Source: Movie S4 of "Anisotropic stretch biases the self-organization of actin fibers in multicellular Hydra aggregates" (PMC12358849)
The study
The authors dissociate Hydra vulgaris body columns into single cells and small clusters and let them re-aggregate. Aggregates lose the adult's basal actin fibers and later form an actin pattern anew. The authors image and measure the fibers, and also perturb aggregates physically.

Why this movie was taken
It is a zoomed-in live view of a small region of one regenerating aggregate confined in agarose, with no other perturbation mentioned. LifeAct-GFP, expressed in the ectoderm, labels actin (grey; brighter means more signal). Single panel. The microscope is probably a light-sheet, but the caption does not say. Orange double-headed arrows, added by the authors, mark fiber direction in two neighboring regions. The printed clock gives hours post-aggregation (hpa), from 30:00 to 43:50; the frame interval is not stated. Scale bar 10 µm. Aggregates of this kind go through cycles of inflation and abrupt deflation, so the tissue may move or shift.

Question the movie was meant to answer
How do the orientations of actin fibers in neighboring regions behave over time relative to each other?

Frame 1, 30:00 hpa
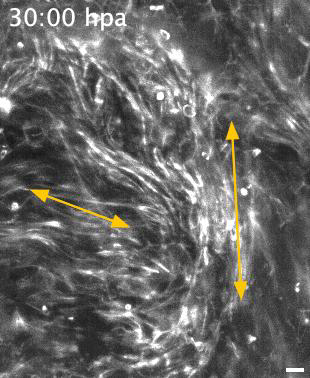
The ectoderm of this Hydra aggregate is rebuilding its contractile actin system and has already ordered it locally, but neighboring regions do not yet agree on a direction. Ectodermal cells in Hydra are epitheliomuscular: each joins an epithelial sheet and carries contractile actin fibers at its base. In the intact adult, these fibers connect mechanically from cell to cell and run parallel to the oral-aboral axis, while endodermal fibers run around the body. Dissociation and re-aggregation removed that inherited order, so direction has to be established anew among mixed cells.

LifeAct-GFP shows that at 30 hpa many fibers are already assembled, and neighbors often lie parallel in bundles tens of micrometers long. The two marked regions differ by roughly 70°. Between them, fibers of the first region steepen toward the second, so part of the mismatch is spread over a curved transition rather than a sharp border. Below, short fibers point in mixed directions, suggesting order is still patchy there.

The movie asks whether these neighbors keep their own directions or come into alignment. If they align, mechanical coupling through cell junctions, tissue stretch or cell rearrangement could each contribute; one frame cannot tell these apart.

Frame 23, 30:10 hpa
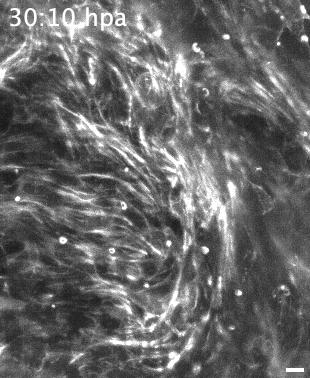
The fiber order in this ectoderm holds over these ten minutes: the patch moves by roughly 10-15 µm, carrying its pattern with it, and the neighboring regions have not aligned. Recognizable bundles in the transverse region and in the steep band beside it travel in roughly the same direction, keeping nearly the same angle to each other. That favors drift, whole-tissue contraction or an inflation-related movement over local fiber remodeling. One interval cannot separate these causes.

LifeAct-GFP now shows long curved bundles in the lower tissue, running from the steep band round toward the transverse fibers. My earlier reading of that area as mixed and patchy was therefore too strong: much of it belongs to an arc. Fibers bend around the inner region much as they do near a half-turn defect in a nematic pattern, known from other Hydra regeneration work, although I am only guessing that one sits here. The arc probably became clearer as the tissue shifted in focus, rather than through new assembly.

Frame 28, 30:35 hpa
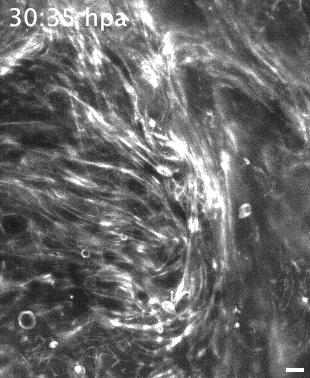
The ectoderm keeps its fiber layout while the tissue rocks back and forth, so its neighboring regions stay mismatched. Recognizable bundles slide several micrometers toward the lower arc by 30:20, then return and pass their starting position by 30:35. A reversal this quick fits pulses of contraction or small volume changes moving the whole sheet, and fits poorly with fibers disassembling and regrowing. It also argues against steady one-way drift.

The transverse fibers now slope slightly more toward the steep band, which may be the start of convergence, but a tilt or bend of the sheet could give the same look. The arc persists through all this motion, so it is a real feature of the tissue. On the far side of the steep band, LifeAct-GFP shows fibers curving over toward the oblique bundles from 30:25 on, probably as the imaging plane crossed more of their basal layer.

A rounded cell-like outline about 20 µm wide, among the steep fibers until 30:20, is then lost. It may have left the focal plane or changed shape.

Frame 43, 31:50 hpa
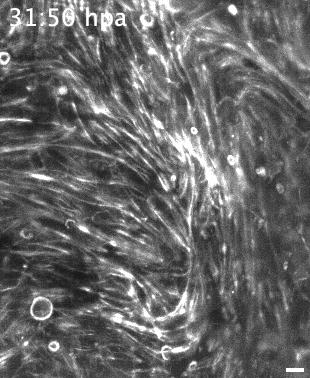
The ectoderm is filling in and combing its fibers within the existing pattern, while neighboring regions keep different directions. In the upper fan between oblique and steep fibers, LifeAct-GFP shows irregular, clumped bundles and dark gaps at 30:35. From about 31:10 these give way to slender, more evenly spaced parallel fibers, and the change persists through 31:50. Fine steep fibers also become visible beyond the bright band. Cells are probably assembling and straightening basal fibers along their neighbors' direction, perhaps guided by shared tension, though a flatter sheet in better focus could contribute.

The transverse fibers still meet the steep band at a large angle, and the lower arc still bends around them. Local order is therefore improving without clear convergence between regions.

Ring-like outlines appear and vanish between frames while the fibers stay put. They are probably loose rounded cells or fragments, which makes my earlier suggestion that one such outline changed shape less likely.

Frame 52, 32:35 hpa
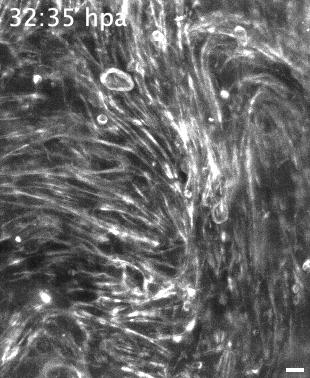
The ectoderm is remodeling the lower bend in its fiber pattern while the mismatch between the main transverse and steep regions widens, from about 55° to about 70°. The gain comes from both sides: the steep fibers stand more upright by roughly 10° and the transverse fibers flatten by about 5°. Neighbors are therefore not converging at this stage.

At 31:50 LifeAct-GFP shows a rounded hook where the steep band turns into the lower arc. By 32:00 to 32:10 this link is a straight, bright strut ending in a sharp node, as if pulled taut. Between 32:20 and 32:35 the strut lies at a shallower angle among short, nearly transverse bundles, and the smooth hook is lost. Contraction, cell rearrangement or fiber turnover could each flatten the sharply bent zone, and shifting focus could exaggerate the change.

So the arc, which survived the earlier rocking, is not fixed. The fastest change is local, where fibers bend most, while the large regions turn only slightly. Elsewhere, fibers beyond the steep band still turn back in a tight loop, and curved fibers emerge below the transverse region, so the wider pattern remains strongly bent.

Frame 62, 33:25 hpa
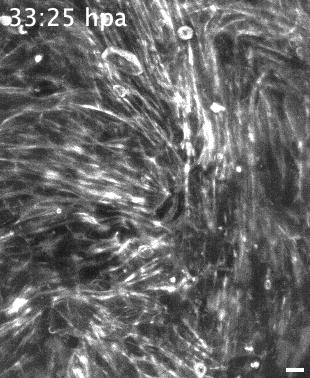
The ectoderm at the lower bend keeps being pulled and slackened, while the transverse and steep regions drift still further apart in direction, to about 80°. LifeAct-GFP shows a taut strut with a bright end again at 32:45, now sloping down toward the steep band instead of rising to it. It then gives way to a splayed, gapped network, and by 33:10 to roughly parallel transverse bundles. Around 33:05 to 33:15 some of these are wavy, as if buckled. Alternating straight and wavy fibers suggest local contraction and release. My earlier reading of a progressive flattening at the bend was therefore too strong, since it moves between several forms.

Between 33:20 and 33:25 the tissue is abruptly stretched along the steep direction: the steep band and fan shift about 17 µm, the bend 11 to 13 µm, and tissue at the lower and far sides only 3 to 8 µm, all the same way. A contraction or an abrupt volume change could do this. As the tissue stretches, a small dark cleft opens wider beside the steep band, between the transverse fibers above and short bundles below that tilt the opposite way. This still fits a half-turn defect, where conflicting directions could concentrate strain, but shifting focus could contribute. In regenerating Hydra fragments, contraction of these fibers stretches tissue most at foci of the fiber pattern, and more mildly between paired half-turn defects (PMC11925399).

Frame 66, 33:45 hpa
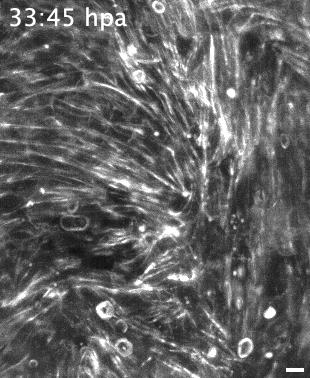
The ectoderm is drawing its transverse and steep fibers into one continuous fan that converges beside the small cleft, so the mismatch, now close to 90° for the nearest lower transverse fibers, is spread over a graded turn rather than removed. LifeAct-GFP shows patchy, short transverse bundles at 33:25. By 33:40 to 33:45 many look longer and straighter, bending down to a bright point at the cleft edge. A Y-shaped actin junction in the fan also becomes the start of a fiber reaching toward this point. Cells are probably being stretched toward a shared anchor, which straightens existing fibers and may help join them end to end, though better focus could add to the effect.

The fan, transverse region, steep band and lower bend now travel together, about 9 to 12 µm away from the transverse side over these twenty minutes. That near-uniform motion is drift of the sheet, so the convergence of fibers on the anchor cannot be put down to one region sliding past another. The cleft persists in every frame and travels with the fan, so it is a real tissue feature. Below it, a bright actin cluster appears at 33:35, weakens, then returns, consistent with pulsed contraction. The lower fibers still tilt the opposite way, so the suspected half-turn defect remains.

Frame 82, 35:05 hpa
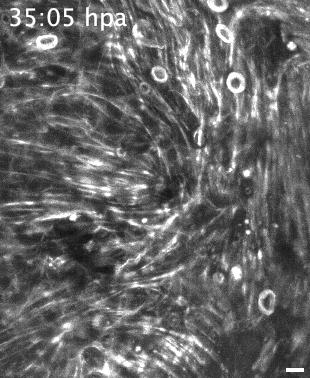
The ectoderm is rebuilding the lower side of the bend as a broad sweep of fibers, while the transverse and steep regions still differ strongly in direction. LifeAct-GFP shows a bright actin cluster below the cleft extending into an oblique strut by 34:10. By 34:40 the strut is longer and reaches the steep band, and by 34:50 to 35:05 several roughly parallel curved fibers lie beside it. Cells are probably aligning basal fibers along a shared line of tension, although fibers entering focus could contribute.

Above the cleft, the fan loosens: fibers no longer meet at one sharp point, transverse bundles lie flatter and end short of it, and the steep band looks interrupted. The shared anchor I proposed was therefore temporary, perhaps held by a passing contraction.

Fibers now curve around the cleft from both sides, strengthening the half-turn defect reading. Farther down, fibers arch away from the new sweep, leaving a disordered three-sided zone beside the steep band, possibly a second defect of opposite sign.

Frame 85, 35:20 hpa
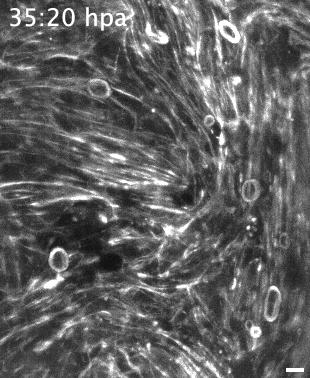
The ectoderm draws its transverse fibers back toward the cleft while the lower sweep loses coherence, so the two sides of the bend are still remodeling separately. LifeAct-GFP shows the short, flat transverse bundles of 35:05 becoming longer, finer and more parallel from 35:10, sloping down to the cleft edge by 35:20. The convergence I called temporary is therefore recurrent, fitting repeated pulling on existing fibers, though better focus could sharpen them.

Below the cleft, a bright strut remains, but the fibers beside it break into short, variously angled pieces. The broad sweep was thus not a lasting alignment. The fan, steep band and bend shift together by roughly 10 µm, while the lower arch on the transverse side moves only 3 to 5 µm, so the sheet is strained between the bend and that arch.

Between the transverse fibers and the lower arch, a sharp-edged dark spot about 12 µm wide stands out from 35:10. A similar dark patch has been visible there, on and off, since about 33:35, so it is a lasting feature: perhaps a gap in the basal fiber layer or an unlabelled cell. Fibers still turn around the cleft, so the mismatch remains.

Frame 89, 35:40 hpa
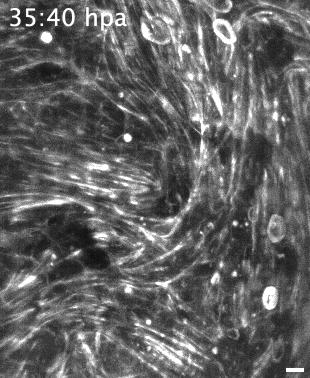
The ectoderm is joining its two directions through a continuous bend below the cleft, so neighboring regions are linked by curvature while still differing strongly in direction. LifeAct-GFP shows a star-like actin node there at 35:20. By 35:25 to 35:30 it opens into a V-shaped and then hooked link, a bright node returns at 35:35, and by 35:40 a smooth hook carries fibers from the transverse side into the steep band. Cells are probably contracting and relaxing while their fibers stay coupled end to end, though focus could alter how continuous the link looks.

Outside the hook, short pieces give way to longer curved fibers from 35:30 onward. The lower sweep is therefore recoverable, and its breakup at 35:20 was not a lasting loss of order. These nested bends further support a half-turn defect around the cleft.

The transverse fibers still stop at the cleft's edge, and its dark zone looks longer by 35:35 to 35:40, perhaps because the tissue is stretched or the plane crosses fewer basal fibers there.

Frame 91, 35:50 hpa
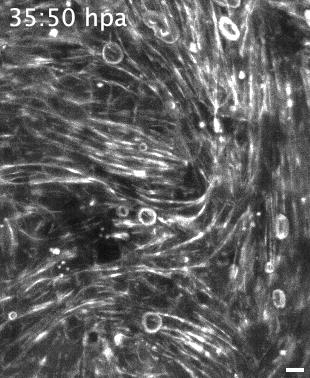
The ectoderm keeps its two directions coupled through the bend and tightens the tissue around the cleft, without bringing the regions into alignment. LifeAct-GFP shows the hook of 35:40 thickening into a blunt V at 35:45, then resolving by 35:50 into two nested curves that run from the transverse side into the steep band. Fibers therefore stay curved around the cleft while their linkage is rearranged, probably by local contraction and release, though a small focus change could help separate the strands.

The dark zone shortens to a small pocket, and the transverse tips lie slightly closer to the steep band. Its lengthening at 35:40 was thus brief and reversible, not an opening gap in the tissue.

The tissue at the hook moves about 15 to 18 µm, away from the transverse side and toward the fan, while the sharp-edged dark spot moves about 8 µm and the tissue on its far side less still, again implying strain within the sheet. Below, the branched node flattens into a longer strand continuing toward the steep band, consistent with fibers being pulled taut.

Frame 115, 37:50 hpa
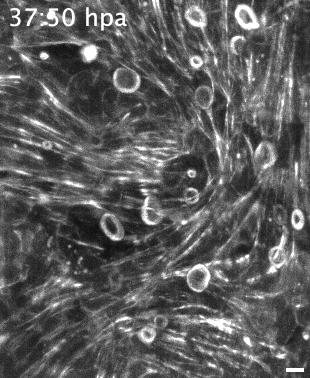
The ectoderm is building a lasting bridge of intermediate direction below the cleft, so the transverse and steep regions are increasingly linked by graded turning but still do not match. LifeAct-GFP shows scattered curved strands at 36:10 becoming straight oblique struts by 36:50 to 37:10, then a denser parallel set reaching from the lower arch to the steep band by 37:50. Because this order grows over nearly two hours, it probably reflects fibers assembling and joining along shared tension, more than the brief pulses seen earlier.

The transverse fibers also lengthen and flatten, ending abruptly at the cleft, so they now stand almost at right angles to the steep band. The hook around the cleft is one of the most stable links here: it is still sharp and continuous at 37:45. At 37:50 it is suddenly faint and the cleft appears as a rounded, fiber-poor pocket about 25 µm wide holding two small actin-rimmed bodies. A change this abrupt, within five minutes, is more likely a shift of the imaged plane or a passing stretch than loss of the fibers.

In the three-sided zone, a Y-shaped junction recurs until 37:30, supporting a second, opposite-sign defect. By 37:50 a beaded strand lies there and the fibers below run flatter. The sharp-edged dark spot is gone, so it was not a permanent gap.

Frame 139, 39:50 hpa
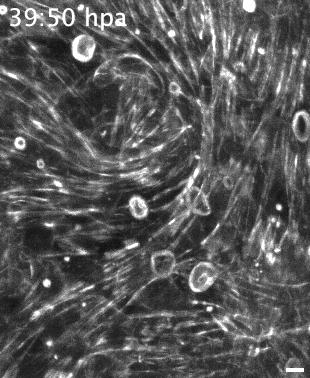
The ectoderm is now bringing neighboring fibers into agreement around the former cleft: the two directions join in a smooth turn there, and the center of conflict has moved inward. LifeAct-GFP shows the round pocket gone by 38:00, with fibers again curving past it, so its outline was a momentary view. The fiber-poor zone left behind fills slowly: fine fibers cross it by 38:30 and occupy most of it by 39:30. The tips of the uppermost transverse fibers rise slightly toward the steep band from 38:00 and clearly from 38:50, and by 39:30 lower ones curve into it too. Because this builds over an hour or more, cells are probably reorienting or adding fibers along their neighbors' direction, though focus could help. Ectodermal muscle processes can reorient, as they do when tissue enters a Hydra bud (PMC5576072).

Short rising fibers and an arching bundle now fill the formerly fiber-poor tissue above the transverse region, curving round a dark center. The suspected half-turn defect has shifted there, about 45 µm from the cleft. The tissue itself moves only about 10 µm in this time, so the pattern has traveled through the cells.

The bridge is a dense sweep until 39:30, then loosens into shorter pieces by 39:50. Farther from the band the transverse fibers still lie nearly flat, 80 to 90° from the steep ones. Flatter fibers below still enclose a three-sided zone with the bridge, so mismatch persists there.

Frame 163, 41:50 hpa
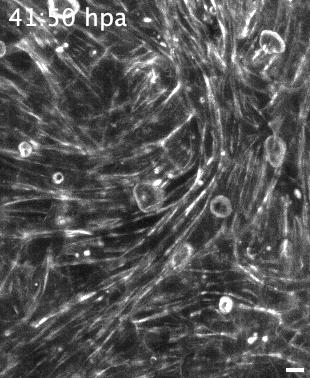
The ectoderm is consolidating its turn into a long shared fiber tract, so the steep region and the lower part of the transverse region now meet through a smooth, graded bend. The LifeAct-GFP-labeled bridge, in short pieces at 39:50, is denser by 40:30 to 40:50. From 41:10 to 41:50 it forms long, closely parallel bundles running from the lower arch into the steep band. Its loosening was therefore temporary. Cells are probably joining and straightening fibers end to end along shared tension, with focus perhaps adding sharpness. Beyond the steep band, patchy signal also gives way to fine fibers that lean with the bend.

Alignment is not complete. The arching bundle around the dark inner center shrinks to a compact whorl of short fibers by 41:10, and fibers still turn around it, keeping the suspected half-turn defect there. The upper transverse fibers thin to a few struts by 41:50. Flatter arched fibers below still meet the tract and steep fibers around the three-sided zone, so the opposite-sign defect probably persists too.

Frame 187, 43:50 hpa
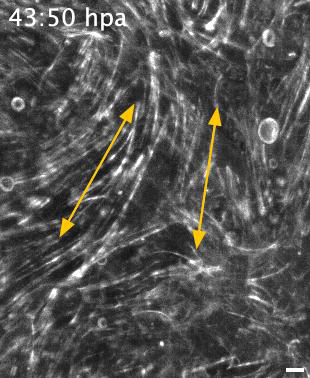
The ectoderm is bringing the fibers beside its long tract closer to the steep direction, and it does so mainly on the transverse side. The authors' arrows now differ by about 20°, compared with about 70° at 30 hpa; the transverse arrow has turned far more than the steep one, which tilts by roughly 12°. The arrow simplifies a curved fan, however. LifeAct-GFP shows fibers nearly parallel to the tract at its upper end, about 70° from horizontal, falling to about 30° at the lower end. Averaged along the arrow, they still differ from the upper steep fibers by roughly 40 to 45°.

Fibers beside the tract are nearly flat at 41:50, more rise toward it by 42:30, and most are oblique and curved by 43:10. The tissue is also moving: it slides about 25 µm toward the fan and away from the steep side before 43:10, and about 12 µm more, mostly sideways, afterward. Following the same tissue, many fibers turn by about 15 to 25°, most of it before 43:10. So the turn is real, but part of the change at any fixed place is already oblique tissue moving in. Cells probably reorient or replace basal fibers along tension shared with their neighbors, although cell rearrangement could contribute.

Alignment remains local. Short fibers still turn around the inner center, now near the edge of view. Below, a strand branching from the tract makes the three-sided zone clearer, so the suspected opposite-sign defect persists. The conflict has become concentrated around these sites rather than disappearing.

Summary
The ectoderm's epitheliomuscular cells carry basal contractile actin fibers and adhere to one another, so pulling in one cell can strain the next. After dissociation they must rebuild a common direction. At 30:00 hpa, LifeAct-GFP already shows ordered bundles, but two neighboring regions differ by about 70° in the authors' arrows. Until about 33:45 the tissue rocks, is briefly stretched along the steep direction, and changes the form of the bend within minutes; the mismatch widens toward 90°. From about 34:10 to 37:50 a bridge of oblique fibers grows, breaks up and returns below a fiber-poor cleft that stays ringed by a curved hook. The cleft fills gradually until about 39:30, while transverse fibers tilt and curve into the steep band. A long shared tract consolidates by 41:50, and the fibers beside it turn further until about 43:10. By 43:50 the arrows differ by about 20°, while residual conflict sits at an inner whorl and a three-sided zone. Fiber turnover, reorientation and cell rearrangement could all contribute; the movie does not separate them.

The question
Neighboring fibers become more nearly parallel where they meet, but only late and only locally. The arrows differ by about 70° at 30:00 and 20° at 43:50, mainly because the transverse side turns. The path between is not a steady decrease: the mismatch grows from about 55° around 31 hpa to nearly 90° by 35 hpa, and away from the tract it stays near there until about 42:00. Convergence first appears next to the steep band, from about 38:00, and becomes broad only after 42:10. Even at the end, fibers along the transverse arrow fan from about 70° to 30° and average 40 to 45° from the steep fibers, so the arrow shows the best-aligned part. The arrows also mark different tissue: the sheet drifts about 80 µm over the movie, and the tissue under the final transverse arrow lay near the lower bend at 30:00. The movie supports local alignment for this pair and only partly a general rule. In the authors' whole-aggregate movie, local fiber order does rise between 28 and 48 hpa. Nothing here shows that one region instructs the other or that tension causes alignment.

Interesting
1. The transverse fibers take the longer way round. They slope down toward the steep band at 30:00, lie nearly flat by about 35 hpa, and rise toward it at the end. A half-turn defect lies at the lower bend until about 33:00 and at the cleft until about 38 hpa, then shifts inward by roughly 40 µm relative to the tissue, and fibers it passes turn the other way. Confidence is fairly good that the pattern travels through the tissue. Orientation maps following mosaically labeled cells would separate fiber rotation from cell exchange.

2. The half-turn bend and three-sided zone probably form an opposite-sign defect pair that persists while nearby fibers align. In other Hydra work, aster-shaped defects mark future heads and paired half-turn defects the future foot region (PMC11925399). Confidence is moderate for the pair and low for its fate. Whole-aggregate imaging with a Wnt3 reporter could test it.

3. Rounded, actin-rimmed bodies are frequent. Those at least 10 µm wide become commoner, from about three per frame at 30 to 31 hpa to about seven at 40 to 41 hpa, then fall again by 43 hpa. Many early ones come and go between frames, but a pair beside the bend keeps its place among the fibers from about 38:20 to 41:30, so at least some may be lodged in the tissue. They could be cells being expelled or engulfed during sorting. Confidence is low. Membrane, lineage and cell-death markers with depth stacks would identify them.

